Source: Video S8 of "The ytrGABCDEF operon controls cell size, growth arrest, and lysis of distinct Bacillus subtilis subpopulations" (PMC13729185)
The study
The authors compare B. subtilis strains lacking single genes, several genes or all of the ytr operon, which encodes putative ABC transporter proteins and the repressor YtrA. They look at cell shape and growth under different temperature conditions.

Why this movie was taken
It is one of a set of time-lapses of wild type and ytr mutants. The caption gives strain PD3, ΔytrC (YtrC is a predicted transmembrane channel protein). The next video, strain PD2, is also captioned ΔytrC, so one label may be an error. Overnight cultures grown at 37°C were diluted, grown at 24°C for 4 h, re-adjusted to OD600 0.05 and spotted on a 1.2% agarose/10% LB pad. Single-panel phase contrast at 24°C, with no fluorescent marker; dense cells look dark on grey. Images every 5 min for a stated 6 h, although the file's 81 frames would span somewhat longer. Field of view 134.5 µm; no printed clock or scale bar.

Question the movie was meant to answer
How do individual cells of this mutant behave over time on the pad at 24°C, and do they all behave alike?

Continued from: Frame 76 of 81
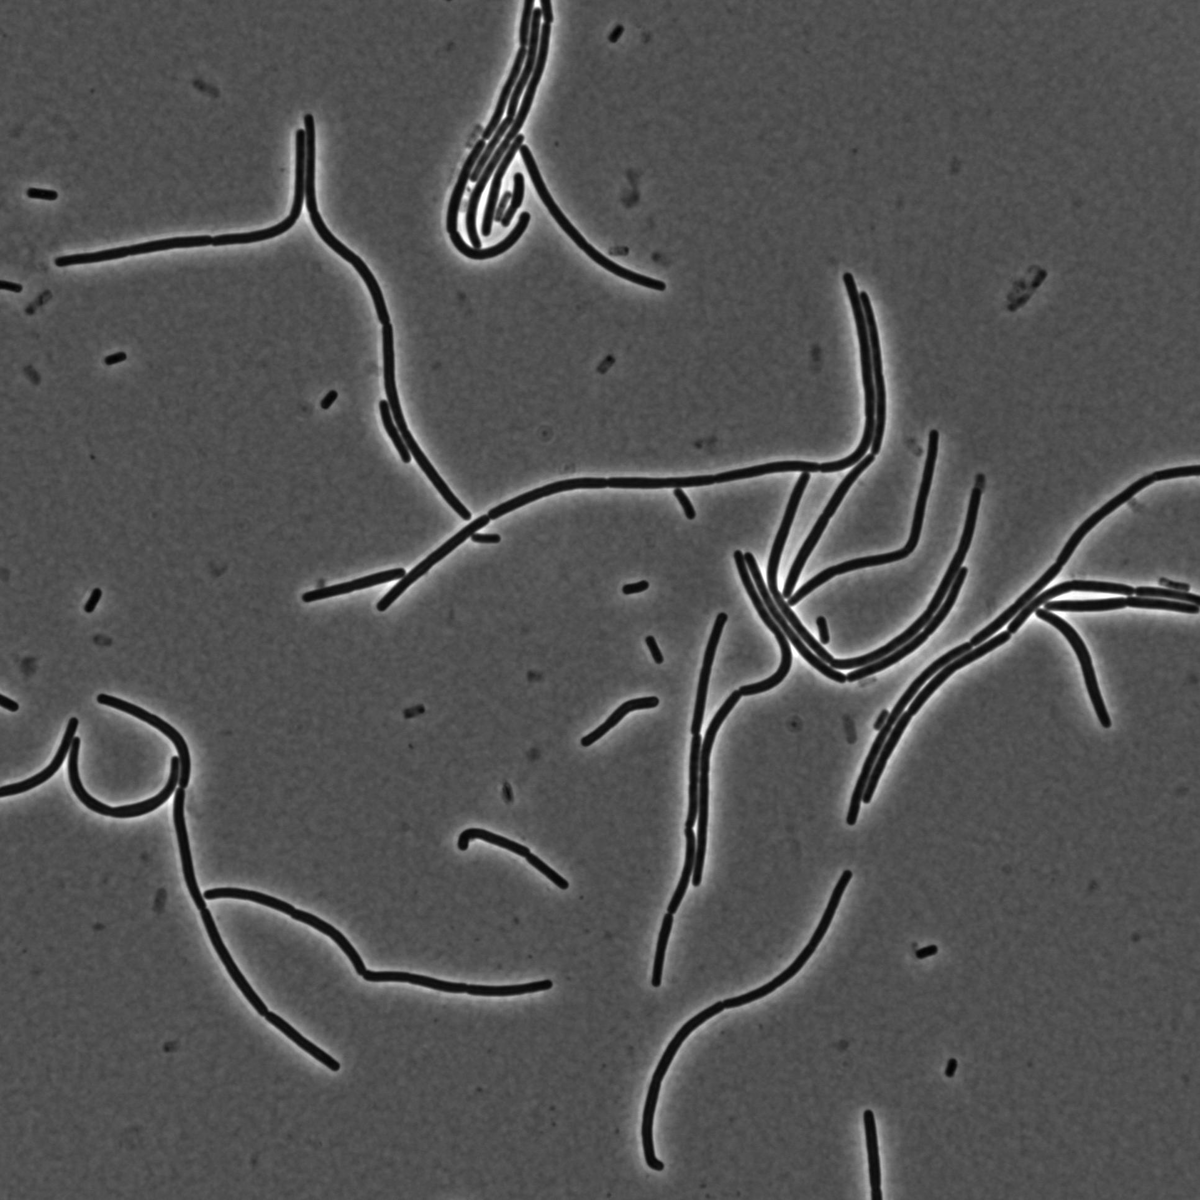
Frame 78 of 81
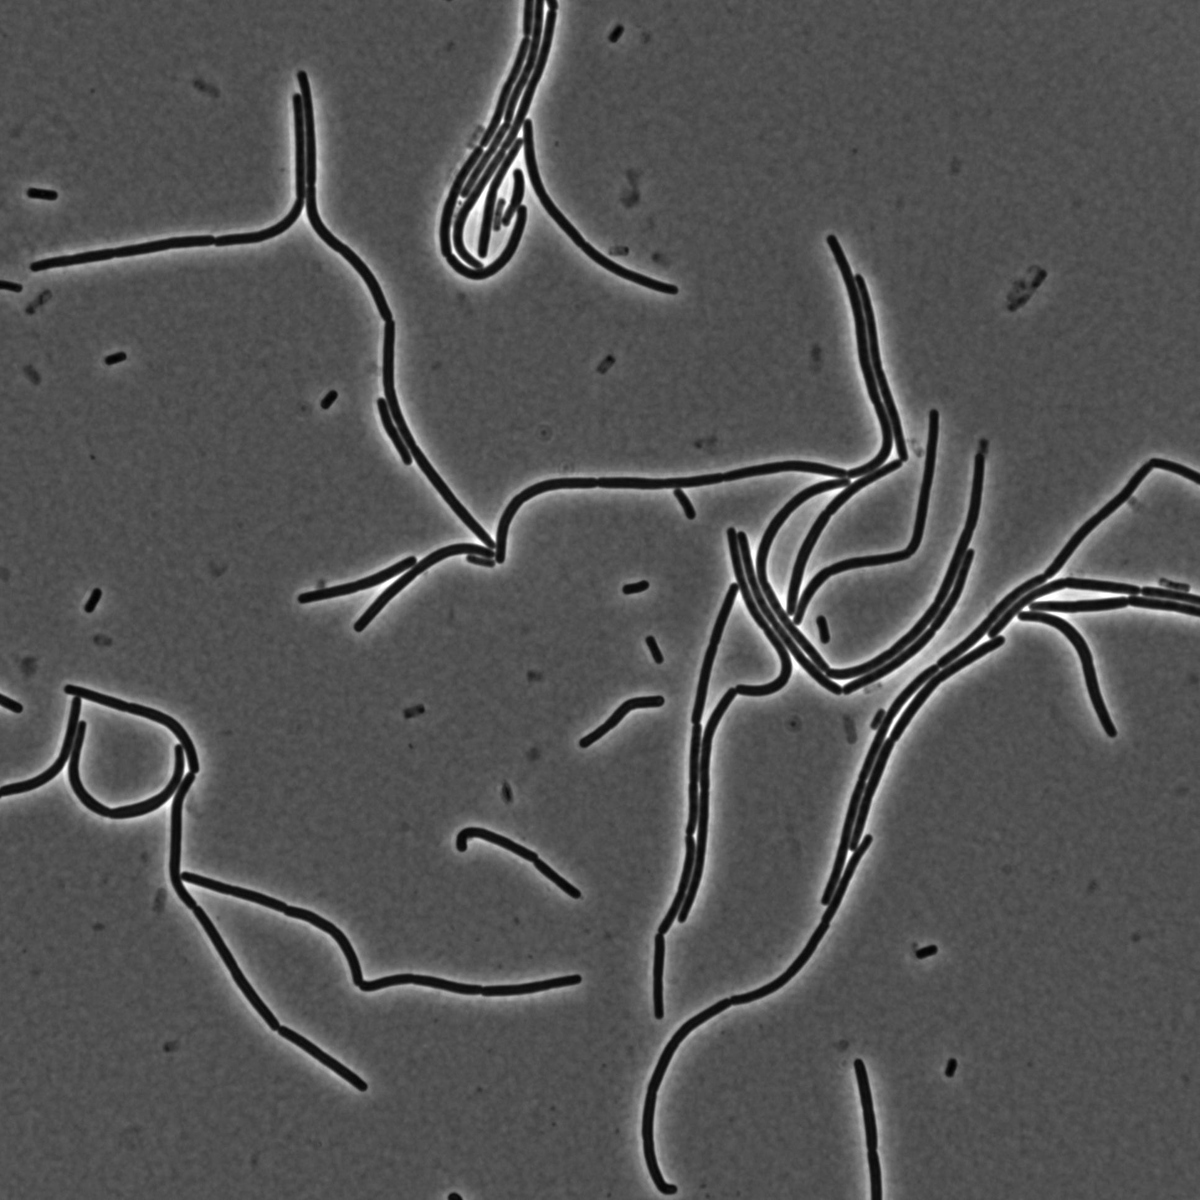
Growth now becomes a pushing force that breaks chains at their weakest points, the joints between daughters. The upper-left chain's tip drives into the central chain beside a second joint. Over ten minutes that joint is carried about 4–5 µm and folds from nearly straight to a sharp V, ending with its two rounded ends side by side. The turgid rods themselves are stiffer, so bending concentrates at the septum; whether autolysins have cut the last wall there is unclear. The joint that opened earlier has slid to roughly 10 µm out of register.

The same mechanics act elsewhere: the elbow right of centre sharpens, and two right-hand chains grow tip to tip, then slide past each other instead of stopping.

Free chains still lengthen nearly 1.2-fold in ten minutes, so contact does not measurably slow wall synthesis. The hooked medium rod gains about 15%, as it did in the previous ten minutes, so it now grows almost as fast as the chains; another medium rod gains under 10%. Short idle rods remain dense and static, one simply being pushed along by the folding chain, and no new lysis is clear.

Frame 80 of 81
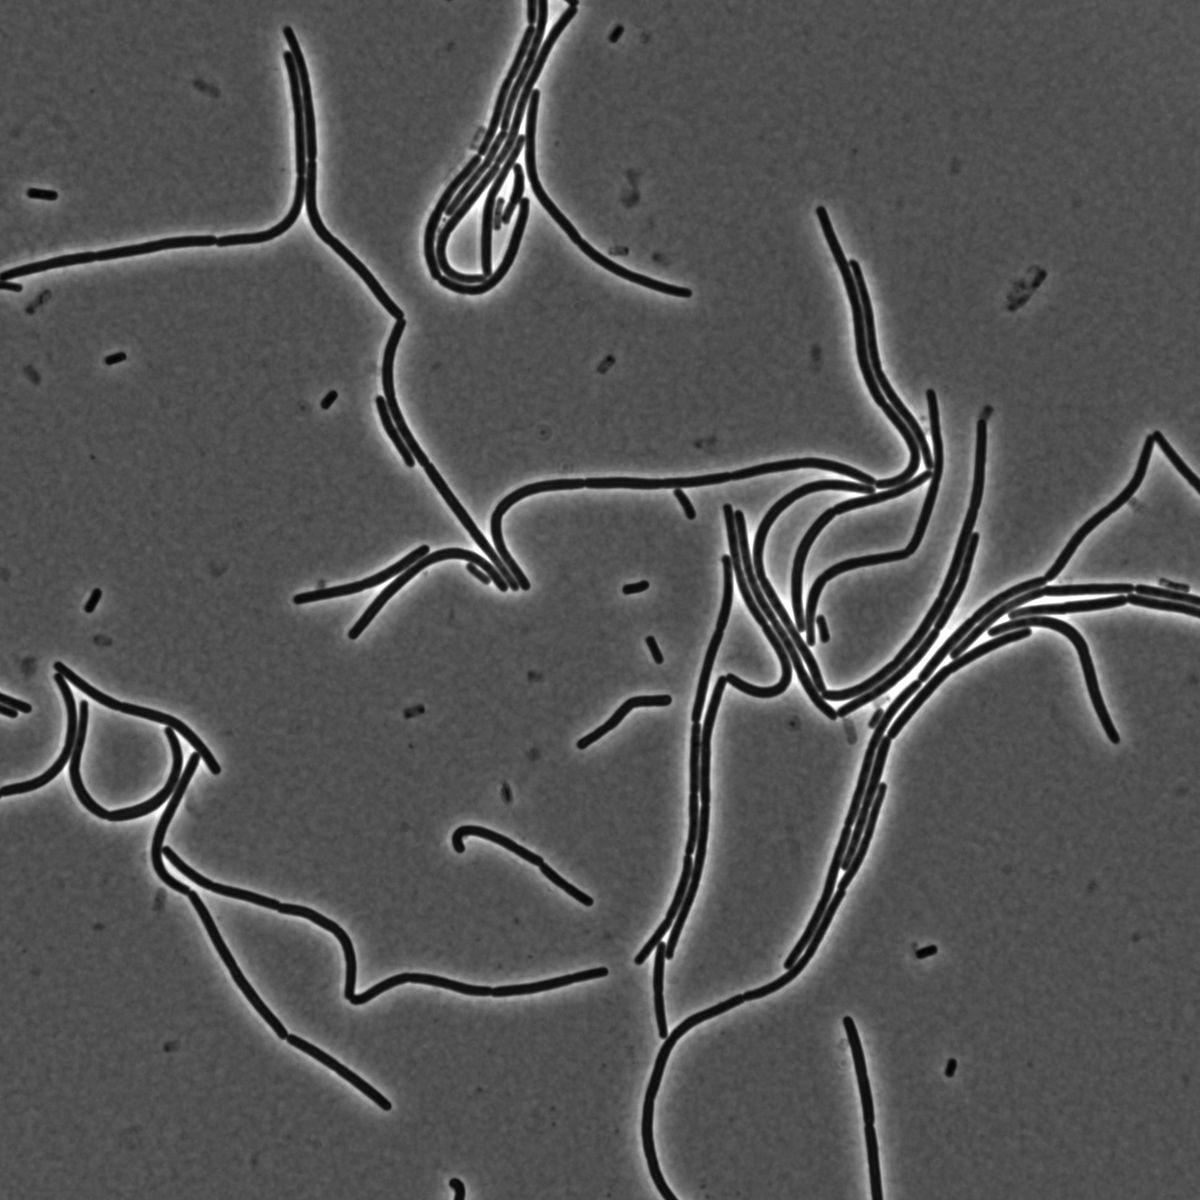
Separation keeps spreading while growth holds, and the uncertain central joint is now resolved. The upper-left chain's tip has driven between the two rounded ends of the folded V, so all three lie side by side. A tip can hardly pass through intact wall, so the daughters are probably fully separated there, with autolysins having weakened the septum and the push finishing the job. In the lower-left loop, the elbow sharpens first, then opens within the last five minutes, leaving ends about 3 µm apart.

Other hinges, including the upper-left chain's remaining joint, fold more sharply but have not clearly parted, so septa seem to be at different stages of being cut.

Two lower-left segments lengthen about 1.17-fold in ten minutes, a doubling time still near 45 minutes, while medium rods gain only about 10%. Short rods stay dense and static, with no new lysis. The population thus remains split between fast, slow and non-growing cells; without wild type, that split cannot be blamed on losing YtrC.

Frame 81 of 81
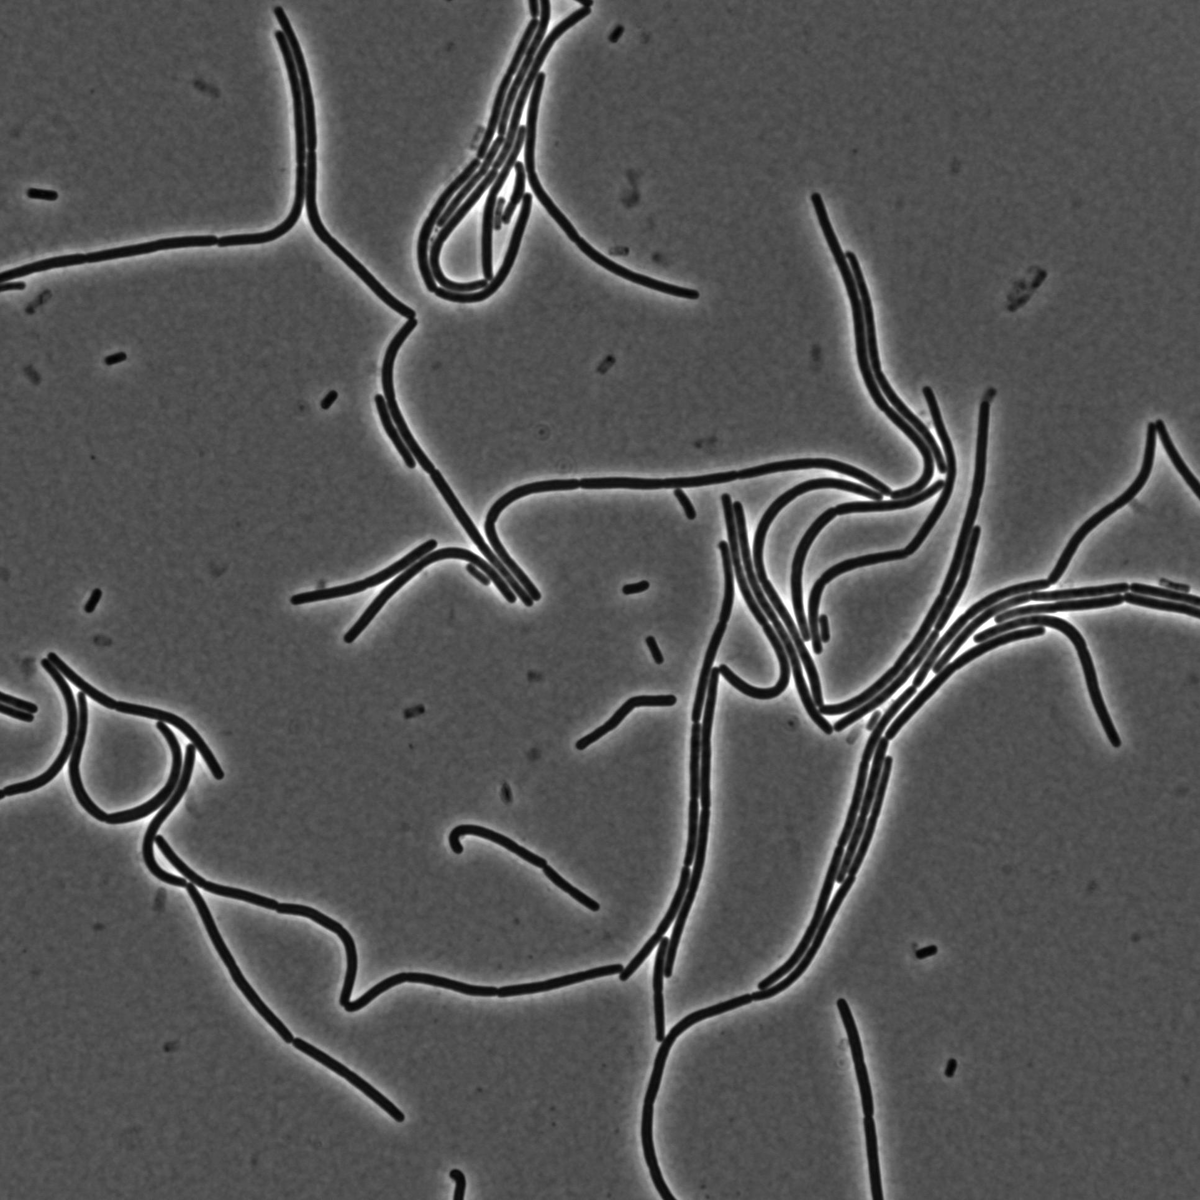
Growth continues to the last frame, and joints are still under strain. In the folded chain right of centre, a narrow gap widens between ends that were touching, so separation is probably finishing there. The lower-left V and the hinges at the right edge and upper left only fold more tightly and still touch. At the lower-left loop's outer peak two rounded ends slide past each other, but these are the free ends of two segments that grew into contact minutes earlier, not a joint giving way. The lower-left chain's tip likewise meets another chain's end; both are new contacts, not division.

Medium rods gain about 6%. The half-dead rod keeps its remnant hours after its sister failed. One short rod squeezed between chains looks paler, though their bright halo could cause this; other short rods stay dense and static.

These cells clearly do not behave alike: some extend fast at even width, some slowly, some idle and some lyse. Fast growers show delayed separation rather than an obvious wall defect, and wild type also chains in the same study's movie. There, however, nearly all rods grow from the start, so the large idle fraction is the likelier difference, although those wild-type cells began longer and may have been less deeply starved.

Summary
*Bacillus subtilis* rods grow by adding wall along their sides under turgor, then divide at septa that autolysins must cut before daughters separate. Times assume 5-min frames; frame 12 repeats frame 11. At the start, dense rods lay among lysed ghosts. Most cells stayed in lag for about 50 min, while a few leaked or lysed. By 1.7–2.5 h (frames 21–31) about a dozen cells had left lag, and their growth accelerated, probably as ribosome and wall-synthesis capacity rebuilt. From 4–5 h extension was nearly exponential at even width. The central rod went from about 4 µm at 1.7 h to 43 µm at 5.5 h, and doubling shortened from about 60 min near 4 h to about 45 min at the end. The growers became chains whose joints buckled as they lengthened. From about 5.7 h joints opened one after another, and freed ends slid past each other until the end at 6.7 h. A few medium rods grew slowly. About fifteen mostly short rods never grew. One creeping, almost idle rod shrank abruptly (frames 60–61) and three idle rods lysed (frames 70–75).

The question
The movie answers this clearly: these cells do not behave alike. Frame 1 already mixes intact cells with ghosts, frame 31 shows growers parting from idle rods, and frames 67–81 show long chains beside static rods only 2–3 µm long. Lysis was scattered, and no fast grower was seen to lyse or bulge, apart from one daughter compartment that died early.

It does not by itself show what losing YtrC does. In the same study's wild-type movie nearly all rods grew from the start and also formed chains, so chaining is not specific to the mutant but the large idle fraction may be. Those cells started longer, so growth history could explain the difference. The PD2 movie shows the same mix (58 of 82 rods tracked from frame 1 were static at 3 h). An earlier paper lists PD3 as ΔytrC and PD2 as ΔytrD (PMC12772383), so PD2's caption is probably the wrong one. Related work describes non-growing small cells in some *ytr* mutants, especially after stationary cultures are shifted from 37 to 24°C (PMC13729164); these idle rods are short but not clearly thin. Growers here end up faster than the wild-type movie's 60–80 min doubling, so pad temperature and frame interval need checking.

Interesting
1. Longer rods at the start more often became growers (mean 3.3 µm, against 2.7 µm for idle rods). Initial size may reflect stationary-phase history or depth of dormancy. I am fairly sure of the trend; there are exceptions both ways. Tracking many cells with a membrane-potential dye, then giving rich medium, would separate dormant from damaged cells. Sudden shrinkage without paling (frames 60–61) suggests turgor loss can come without leakage of cytoplasm; propidium iodide would test this.

2. One half of a rod died while the other grew for hours, still carrying its remnant (frames 19–81). A sealed septum probably protected the survivor. I am fairly sure of the event, less of its cause. A membrane dye plus cytoplasmic GFP would show sealing before leakage.

3. Joints often folded sharply before opening, sometimes where another chain's tip pushed. Growth forces may help finish separation of autolysin-weakened septa. Folding is clear; causation is a guess. Comparing joint opening in microchannels that prevent buckling, and in mutants of the separation enzymes *lytF*, *cwlS* and *lytE* (PMC10653849), would test it.

